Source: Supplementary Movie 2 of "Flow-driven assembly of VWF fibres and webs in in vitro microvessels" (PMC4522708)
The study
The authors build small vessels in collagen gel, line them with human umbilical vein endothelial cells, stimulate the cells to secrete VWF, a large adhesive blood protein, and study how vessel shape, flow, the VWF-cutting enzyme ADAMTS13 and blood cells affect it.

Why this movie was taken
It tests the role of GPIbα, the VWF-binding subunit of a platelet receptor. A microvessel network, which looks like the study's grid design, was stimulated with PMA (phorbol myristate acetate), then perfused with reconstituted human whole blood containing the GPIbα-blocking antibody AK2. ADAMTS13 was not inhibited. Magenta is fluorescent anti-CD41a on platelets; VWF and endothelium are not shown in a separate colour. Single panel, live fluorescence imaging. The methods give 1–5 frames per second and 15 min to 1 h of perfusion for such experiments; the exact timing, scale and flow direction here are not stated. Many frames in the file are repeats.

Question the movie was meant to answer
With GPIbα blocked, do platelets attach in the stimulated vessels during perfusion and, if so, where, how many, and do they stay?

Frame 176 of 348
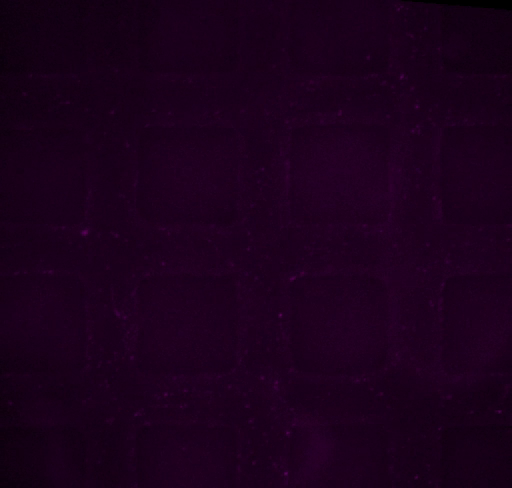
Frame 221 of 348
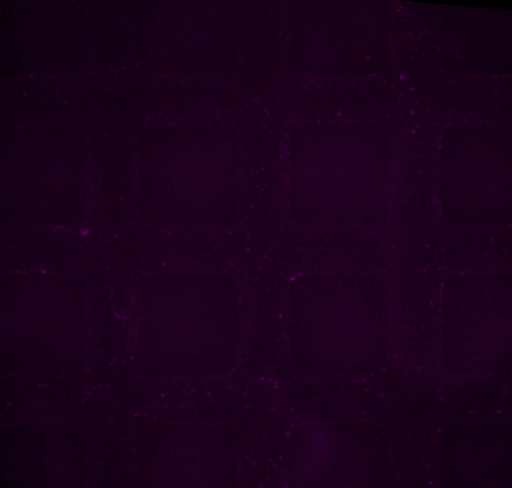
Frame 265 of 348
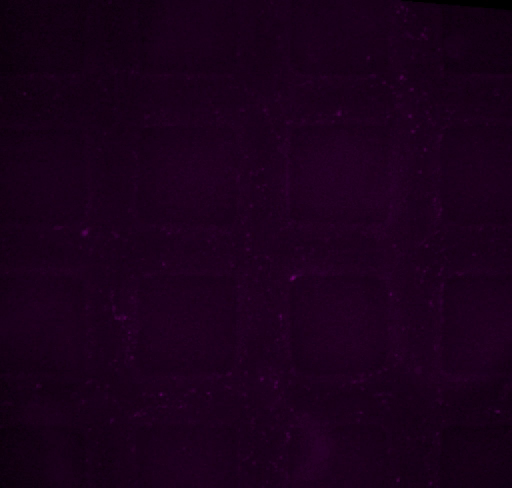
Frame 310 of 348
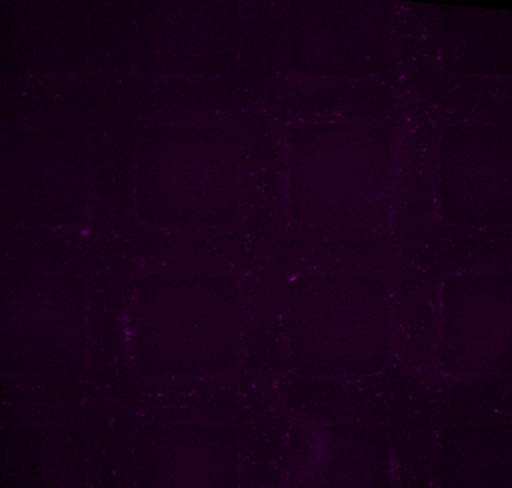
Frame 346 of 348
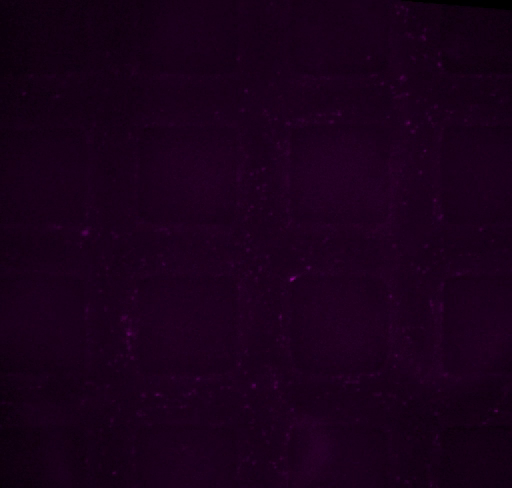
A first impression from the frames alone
One limb of a curved platelet strand slips downstream and gathers into a clump while the bend stays near its place. Seen: the strand keeps an upstream limb and a bend through frame 265. By frames 277-286 the limb is gone and a compact clump sits just beyond the bend, closer to the island's side. Neighbouring spots and the vessel edges do not shift with it. Inference: the platelets mark a flexible tether, probably a short VWF fibre, that came loose upstream but stayed anchored elsewhere. A fixed endothelial border should not move this way. VWF is not shown, and platelet exchange could mimic part of the change. If it is VWF, platelets stay on a mobile fibre despite GPIbα blockade, and partial release moves the load downstream without shedding it.

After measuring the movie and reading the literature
One platelet-marked strand slips and gathers downstream
In one vessel where platelets' main receptor for the sticky blood protein VWF was blocked, a single L-shaped line of platelets came apart at its corner and part of it folded into a nearby clump, with no net loss of platelet signal in the neighbourhood.

The claim rests on one strand in one movie. VWF was not imaged, so its part in the event is untested.

Platelets here were treated with AK2, which blocks the receptor they normally use to hold VWF. Few attach. One group in the left-hand channel forms a thin line that by frame 236 looks like an L. Between frames 267 and 291 the L comes apart. Its corner tips downward, becomes a compact rod and merges with a spot already present. The brightest point moves in small steps from y 318 to y 331, through places that were nearly empty before. Neighbouring spots and the frame as a whole hold still.

The limb and bend lose about 1227 units and the clump gains about 1313. Of 19 places with a paired local gain and loss, this is the largest, about twice the next.

Several measurements limit a simple story. The bend did not just stay: half its signal moved. The moving piece doubled in signal on the way, so further material joined it or landed on it. The neighbourhood as a whole rose 17%, so new arrivals are possible. A faint upper piece crept separately and then faded or left; its track is rough. Smaller paired changes at 18 other sites show that exchange is common, so the matching totals alone prove little.

The best reading is still a flexible tether that gave way near its corner. VWF is the likely material: the paper's AK2 vessel shows a curled VWF strand in a channel, and its text says strands detach intact. A deforming platelet aggregate, or separate platelets trading places, remain possible. Whether an enzyme cut it or an anchor failed cannot be decided.

Movement with retained load is not special to the blocker. In Movie 1, without it, one brighter strand drops about 13 px and keeps its signal within 3%. That is 1 of 4 movies opened; Movies 3 and 4 gave no equally clear case and Movie 5 was not a fair test. The Movie 1 strand also moves much faster in image count, so a shared mechanism is not shown.

The paper already says that strings form, detach and get trapped. What is left as new is small: a live example of partial release in which the platelet signal stays close by. Co-labelled VWF and more events would be needed to say that platelets hold a moving VWF fibre without GPIb-alpha.

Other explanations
1. Separate platelets leave while others land: about 15%. For: 17% local rise, doubling of the piece, 18 smaller paired sites. Against: stepwise motion of a bright peak through empty windows.
2. A small platelet aggregate held by other ligands deforms or rolls, with no VWF fibre: about 20%, overlapping with the connected-strand reading; not excluded because VWF is not shown.
3. Endothelial edge or cell retraction: below 5%; the strand is inside the channel and edges do not move.
4. Drift, focus, repeated frames, compression: below 3%.
ADAMTS13 cutting against anchor failure cannot be told apart; lack of a matching event in Movie 3 is weak evidence because thrombi there are dense.

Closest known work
Nearest opened: PMC4522708, the source itself. Same: AK2, detaching and trapped VWF strands, string turnover without AK2. Left as new: one live, image-by-image example of partial release with the platelet signal kept nearby.
PMC8652131 (opened, passages): transient VWF strings anchored on HUVEC recruit platelets; fixed endpoint, no release tracked.
PMC6053440 (opened, passages): erythrocytes on VWF strings under flow; no release event in the passages read.
PMC5567343 and PMC12687593 (abstract only): single-molecule VWF extension, and simulated reversible VWF-platelet aggregates.
Ten openly licensed title/abstract searches found no exact match; older subscription papers on string movement were out of reach.

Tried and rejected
Drift, repeated frames and a fixed-border reading were rejected. Automatic spot tracking found slow movers in every movie, many probably false links, and was not used to claim repeats. A redistribution score was dominated by thrombus growth in bright movies. Signal balance alone was tested against 18 other sites and judged not specific by itself; the stepwise track is the stronger evidence. One script returned nothing and was rerun in lighter form. Speed was not estimated because timing and scale are not given.

